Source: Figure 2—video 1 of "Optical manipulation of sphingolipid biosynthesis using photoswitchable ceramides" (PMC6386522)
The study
The authors made ceramide analogues (caCers) carrying an azobenzene group, which UV-A light (365 nm) switches to the bent cis form and blue light (470 nm) switches to the straight trans form. They test them in artificial membranes and as substrates for sphingolipid-making enzymes.

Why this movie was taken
It belongs to the tests on artificial membranes; no cells are filmed. It shows a supported lipid bilayer on mica made of DOPC, cholesterol, sphingomyelin and caCer-3 (10:6.7:5:5 molar ratio), which has its azobenzene in the sphingoid base. It is a single panel of high-speed atomic force microscopy height images at room temperature: colour gives height, brighter is taller (bar from -2 to 3 nm). In these bilayers the paper identifies the taller areas as liquid-ordered domains, about 1 nm above the lower liquid-disordered phase. A pink circle marks switching to cis and a blue circle marks switching back to trans. One frame per 1.5 s; the printed clock runs from 00:00 to 03:07 (min:s). Scale bar 500 nm.

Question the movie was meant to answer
Does switching the shape of caCer-3 with light affect the lipid domains in the bilayer, and if so, how?

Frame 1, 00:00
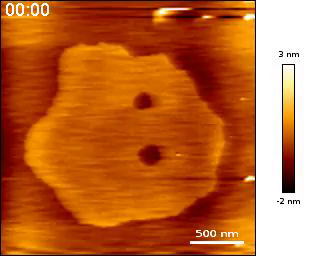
This supported membrane is separated into two fluid phases. Sphingomyelin's mostly saturated chains pack with cholesterol into a thicker liquid-ordered (Lo) phase, while DOPC, kinked by its double bonds, dominates the thinner liquid-disordered (Ld) phase. The step between them exposes hydrocarbon, and the resulting line tension favours short, smooth boundaries. Molecules can diffuse within and between the phases, so domains can be remodelled if the packing changes.

caCer-3 is the switchable component. Its straight trans form should pack well beside sphingomyelin, whereas the bent cis form should disrupt that packing. The experiment asks whether switching shifts the balance between Lo and Ld.

At the start, one Lo domain nearly 2 µm across stands above the surrounding Ld phase and encloses two Ld pools of roughly 150–220 nm. The pools are only about as low as the outside Ld, too shallow to be holes through a bilayer 4–5 nm thick. They are round, as line tension predicts, but the outer edge is lobed, perhaps because friction with the mica slows relaxation or smaller domains merged earlier. No light marker is shown, so this is the baseline, with caCer-3 presumably mostly trans; height alone cannot confirm the isomer.

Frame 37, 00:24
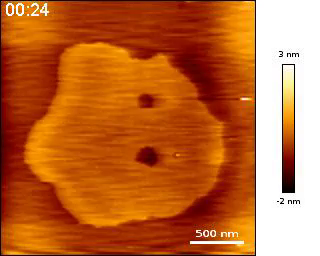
Before any light marker appears, the Lo and Ld phases coexist with little net exchange: over 24 s the Lo domain keeps its area to within 1%, its lobes and its height step above the Ld phase. This steadiness is the reference for judging the light response.

The boundary is not frozen, though. Its edge shifts by tens of nanometres, the notch between the two upper lobes becomes somewhat deeper, and the enclosed Ld pools vary between round and angular. Thermal motion probably ripples the boundary while line tension pulls it smooth, although line-by-line scanning can add some of the jaggedness. Beneath this flicker both pools shrink slowly: the upper one loses nearly a fifth of its area and the larger lower one about a tenth. Line tension would do this, because a small, tightly curved pool costs the most boundary for its area, so its Ld lipids probably dissolve through Lo toward the flatter outer edge.

The large lobes persist while the small pools stay roughly round. This fits the suggestion that drag from the mica slows relaxation, since shape changes over longer distances must move more lipid, but pinning of the edge is also possible.

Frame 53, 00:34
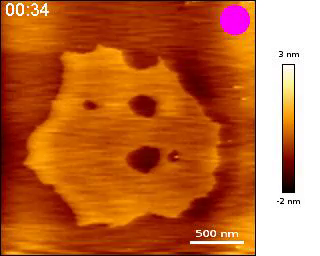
Soon after UV-A begins, the membrane shifts from Lo toward Ld. The pools change little until the cis-switching marker appears at 00:28, then grow from 00:30: by 00:34 the upper one is about 250 nm across and the lower about 300 nm, well beyond baseline flicker. Ld also eats into the outer edge, deepening the upper notch and leaving pointed projections.

Bent cis-caCer-3 probably packs poorly beside sphingomyelin and cholesterol, so lipids leave the ordered phase and mix with DOPC. New Ld pools open within the Lo domain, one beside a bright speck present before illumination, another toward the left lobe. Lo is therefore destabilised internally as well as at its rim; the speck may be a defect that eases nucleation.

The cusps suggest that Ld advances faster than line tension can smooth the edge, or that some points are pinned. Heating could also melt Lo; the brief scan streaks at light onset cannot explain continued growth.

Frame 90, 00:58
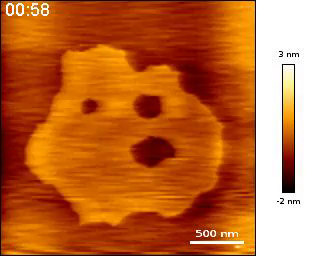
The UV-A conversion of Lo to Ld slows into a new balance, and line tension reshapes what has formed. Lo reaches its smallest area, about 12% below baseline, near 00:40; after that the pools keep growing to about 00:46 while the rim creeps back outward along its upper and left edges. The lower Ld pool and the pool beside the speck touch through a narrow neck at 00:37, part again at 00:39, and stay joined from 00:40. Merging removes boundary, and the roughly 500 nm teardrop shortens to about 400 nm and fattens by 00:58, confirming that both phases are fluid. Its tip stays at the speck for many seconds, so a defect there probably pins the edge. The sharp Lo projection beside the upper notch also blunts quickly.

A tiny pool near the lower edge is visible from 00:39 to 00:48 and gone by 00:49, probably because its strongly curved boundary was too costly to sustain. The left pool survives and rounds up.

The marker is off by 00:46, and total pool area then falls by about a tenth by 00:58, the small left pool fastest, as slow line-tension dissolution would produce. Lo nevertheless stays about 11% below baseline. Transient heating should fade almost at once, so this favours lasting cis-caCer-3, which relaxes slowly in the dark.

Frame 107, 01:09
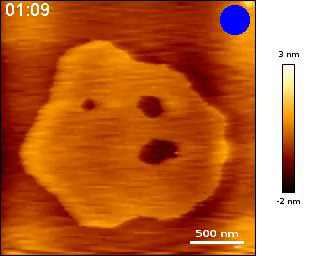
Blue light reverses the balance, and the membrane begins turning Ld back into Lo. In the dark until 01:06 the outer edge only flickers, as expected if cis-caCer-3 persists, but the enclosed pools go on shrinking slowly: their total area falls by about 12% from 00:58, and the smallest loses nearly a third. Loss that is fastest in the smallest pool points to line tension dissolving it, though slow dark relaxation to trans could add to it.

The switch is far faster. Once the trans-switching marker is on at 01:07, the upper edge is already rounding. By 01:09 Lo has filled most of the upper notch, blunted the lower projections and advanced by roughly 50 nm at the sides, gaining about 13% in area within some 3 s and already matching its starting area. Straight trans-caCer-3 probably packs with sphingomyelin and cholesterol again, drawing them out of the Ld phase.

Roughly nine-tenths of that gain is at the outer rim. The pools lose only about a fifth of their area, the lower one shortening from about 380 to 350 nm, and all three remain. The outer Ld may supply Lo-forming lipids more readily, whereas closing a pool requires its DOPC to escape through Lo. The lower pool still reaches the speck, supporting pinning there.

Heating by light would not readily explain opposite responses to the two wavelengths, so isomer shape is the better explanation.

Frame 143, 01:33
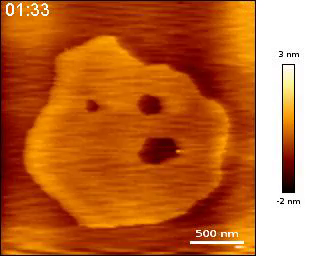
The membrane has reached a new Lo/Ld balance. Lo's outward advance was largely complete within seconds of blue light; further illumination and the dark period after 01:24 add only a slow gain of 1–2%, mostly where Lo fills the shallow notch in the lower edge. This fits rapid switching to a mostly trans mixture that is then stable in the dark.

The Lo domain now covers about 3% more area than before any light. Lipids may have been recruited from membrane outside the view, or the starting mixture may have held some cis-caCer-3; height cannot decide.

Line tension still tidies the boundary. The lower notch comes and goes before it is gone by 01:24, and elsewhere the lobes shift only by about the usual flicker.

All three Ld pools persist at nearly constant total area, including the left one created under UV-A, and the lower pool remains about 350 nm long. The domain has therefore regained its Lo area without regaining its layout. DOPC must cross Lo to leave a pool, which may be slow, though residual cis-caCer-3 could also sustain some Ld: in vesicles of another azobenzene lipid, blue light left 3–30% cis depending on the salt in the water (PMC11636378). The lower pool rounds at 01:28 but is drawn to the speck again by 01:33, consistent with local pinning.

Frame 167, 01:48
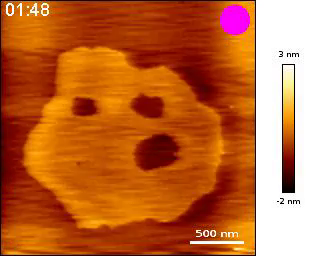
A second UV-A exposure drives the membrane from Lo toward Ld again, so the response repeats. The dark state is steady through 01:37; after the cis-switching marker appears by 01:40, all three pools grow from about 01:42 onward. By 01:48 the left pool has widened from about 120 to 230 nm and the upper one from about 210 to 300 nm, while the lower has reached about 420 by 340 nm.

Coarsening alone would feed large pools at the expense of small ones. Their joint growth, while the top lobe retreats roughly 100 nm, instead indicates that Lo itself is converting, probably as cis-caCer-3 loosens its packing. Lo area falls by about a tenth.

About two-thirds of that loss is at the outer rim and one-third is growth of the pools left by the first cycle, which need no new nucleation. For their size the pools respond much more strongly, nearly doubling in area. One tiny pit toward the left lobe may be a new pool, but only at 01:48. The lower pool bulges around the speck, its edge still indented there, consistent with local pinning. Retreat is uneven, strongest along the top and slight at the left flank and lower left edge.

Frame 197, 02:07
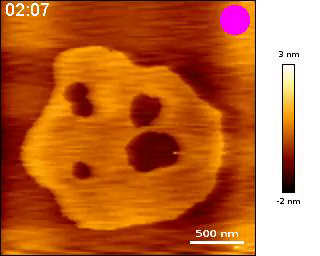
Under continued UV-A the membrane rearranges more than it converts: Ld keeps growing inside the domain, but the rim moves back outward, so Lo area falls by only 1–2%. The pit suspected at 01:48 is a genuine new Ld pool: it grows steadily to about 170 nm, evidently past the size at which line tension would close it.

The older pools enlarge too. The lower one lengthens from about 420 to 490 nm, almost entirely away from the speck; its edge beside the speck stays put, supporting pinning. The left pool sends out a second lobe with no separate pool seen merging, and its waist persists, so local growth or pinning is outpacing rounding. Only about 40 nm of Lo now separates the upper and lower pools, but they have not joined.

Meanwhile the outer edge advances by about 15 nm on average around most of the domain, while the lower edge flattens and the upper notch becomes shallower. An advance on opposite sides is not scan drift. It offsets roughly two-thirds of the pool growth, as if expanding Ld inside were pushing fluid Lo outward. A bent lipid also needs more room: in vesicles of another azobenzene lipid, switching to cis enlarged the membrane by up to about 20% (PMC10625111), so area expansion may add to the push.

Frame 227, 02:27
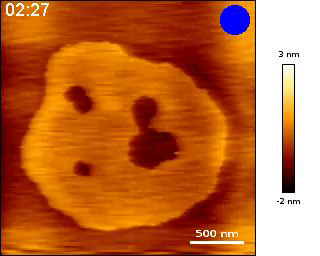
Blue light again returns Ld to Lo, after UV-A had joined two Ld pools. The thin Lo bridge between the upper and lower pools gives way by 02:12, leaving a neck about 100 nm wide. The UV-A marker is off by 02:15, yet the outer domain barely changes through 02:24, again as expected if cis-caCer-3 persists. In that dark interval all the pools shrink, the smaller the faster: the lower one loses roughly a tenth of its area, the upper about a fifth and the smallest about a third, and the upper one rounds. This is the size order expected if line tension drives dissolution, and it repeats the slow loss seen in the first dark interval.

By 02:27, with blue light on since 02:25, Lo has filled much of the upper notch, advanced about 70 nm beside the top lobe and smoothed the lower left flank, adding about 9% to its area within seconds. Trans-caCer-3 is probably packing back into Lo. All the pools remain; the lower one narrows from about 510 to 460 nm, mainly away from the speck.

Unlike the first-cycle merger, the neck has not widened away. Pinning, drag or regrowing Lo may be opposing the relaxation.

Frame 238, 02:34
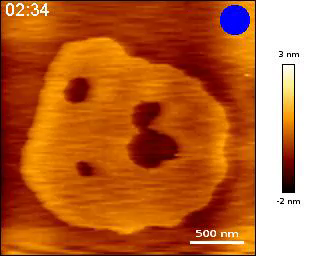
Under continued blue light the Lo phase goes on advancing at the outer rim for several seconds, while line tension reshapes the Ld pools. From 02:27 to about 02:33 Lo gains a further 5–6% in area, some two-fifths of the whole blue response, then levels off. The top lobe advances about 40 nm, and the lower right and lower left edges by 50–75 nm. The lower edge becomes bumpy, so Lo is probably adding locally faster than the boundary can smooth, although pinning could also contribute.

The left pool now loses its waist: its lower lobe draws in from 02:28, and by 02:31 a single compact pool roughly 240 nm across remains. Its area stays roughly constant, indicating that fluid Ld is shedding boundary length rather than converting to Lo. The UV-A waist was therefore not permanently pinned; local growth probably maintained it.

The upper pool shortens by about 40 nm, but the lower one stays near 460 nm long and still reaches the speck, and their neck persists. Total pool area hardly changes after 02:28, and it is about five times the original, while Lo as a whole now covers about 6% more than before any light. Light therefore restores the amount of Lo but not its layout, consistent with DOPC leaving the pools slowly.

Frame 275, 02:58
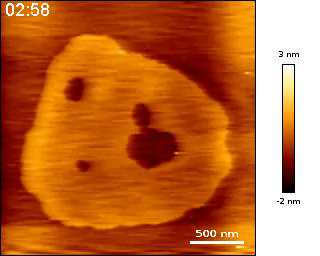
In the dark after blue light, the membrane keeps coarsening: the small Ld pools shrink while the large one holds its size. The blue-light marker is still on at 02:37 and gone by 02:40. By 02:58 the upper pool has narrowed from about 260 to 180 nm, the small left-side pool from about 175 to 130 nm, and the left pool more modestly. The lower pool stays near 460–470 nm and still reaches the speck.

Tightly curved pools have the highest boundary cost, so their DOPC probably dissolves through Lo toward flatter boundaries, including the outside Ld. The upper pool can also drain through its neck, which persists. The lower pool gains far less than the others lose, so most of the lost Ld probably escapes outside, where the Lo outline draws in by just under 1%, or converts late to Lo.

Line tension also remodels the rim: the upper notch straightens, the lower bump disappears, and a right-hand point at 02:54 blunts by 02:58.

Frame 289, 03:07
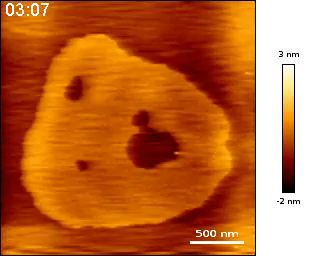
In the dark, the membrane keeps its overall Lo/Ld balance while the upper Ld pool continues to drain. Its far end draws back gradually from about 03:03, shortening the pool from roughly 225 to 155 nm by 03:07, while the neck to the lower pool persists. The separate left pool began at nearly the same size but barely changes, which suggests that flow through the neck empties a pool faster than DOPC can dissolve through Lo. Line tension would drive that flow, because the smaller pool is more sharply curved. The lower pool stays near 460 nm, but the transferred area would widen it by only some 20 nm, within flicker. The smallest pool may shrink slightly, and the lower pool still reaches the speck.

The outer rim only flickers. Across the two cycles, UV-A expanded Ld and blue light restored Lo, consistent with reversible control by caCer-3 shape, but the leftover pools show that domain layout retains a history.

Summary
In this membrane, sphingomyelin and cholesterol form a thicker Lo phase beside a thinner, DOPC-rich Ld phase, and both are fluid. The shape of caCer-3 probably tips their balance, while line tension rounds what forms. A lobed Lo domain with two slowly shrinking Ld pools kept its area until UV-A began at 00:28. From 00:30 the pools grew, new ones opened and the rim was eaten back; Lo lost about 12% of its area by 00:40, when two pools merged for good. Most of that loss persisted in the dark to 01:06, though the pools shrank slowly. Blue light, on by 01:07, sent Lo outward within seconds to slightly more than its starting area but left three pools.

A second UV-A exposure, on by 01:40, cut Lo by about a tenth by 01:48. Later the pools kept growing, a new one opened, and the upper and lower pools joined by 02:12, but the rim crept outward and Lo area hardly changed. Blue light, on by 02:25, advanced the rim again until Lo covered about 6% more than at the start. In the dark from 02:40 to 03:07, the smaller pools dissolved and the upper one shrank, probably draining through its neck. Four pools remained, two of them connected, inside a smoother outline.

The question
Yes. Switching to cis expands Ld at the expense of Lo, and switching to trans restores the Lo area, even exceeding it, but not the original layout. The frames around 00:28–00:42 and 01:40–01:48 show the first response; those around 01:06–01:09 and 02:25–02:33 show the second. Opposite, repeated responses that outlast the light argue against simple heating. The paper's companion movie of caCer-4 shows the same directions: rim retreat and pool growth with UV-A, rim advance with blue light.

The movie answers clearly that light remodels the domains, but only partly how. Height does not report isomer or lipid composition, so looser packing by the cis form is inferred. It shows one domain and no caCer-free control. From 01:48 to 02:07, outline expansion offset about two-thirds of the pool growth, so pool growth alone overstates Lo loss.

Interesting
1. Ld pools made under UV-A outlast blue light, whose Lo gain is mostly (roughly nine-tenths) at the outer rim. Slow DOPC escape through Lo could give the membrane a memory; residual cis-caCer-3 could too. Persistence is certain, the cause uncertain; the steady shrinkage of small pools in the dark favours slow escape. Test: longer blue exposure, isomer measurement, and a fluorescent Ld lipid to follow escape.

2. The Ld neck formed by 02:12 still exists at 03:07, whereas the first-cycle merger relaxed within about 20 s. Pinning, mica drag or a local difference in composition could hold it. The neck is clear; its cause, and flow through it, are guesses. Test: repeat on a cushioned or free-standing bilayer.

3. The large pool's edge stays at the bright speck from 00:40, and one pool opened beside it. A membrane or mica defect may aid nucleation and pin the boundary. Pinning is likely; nucleation rests on one event. Test: map specks before UV-A and compare nucleation sites across many domains.

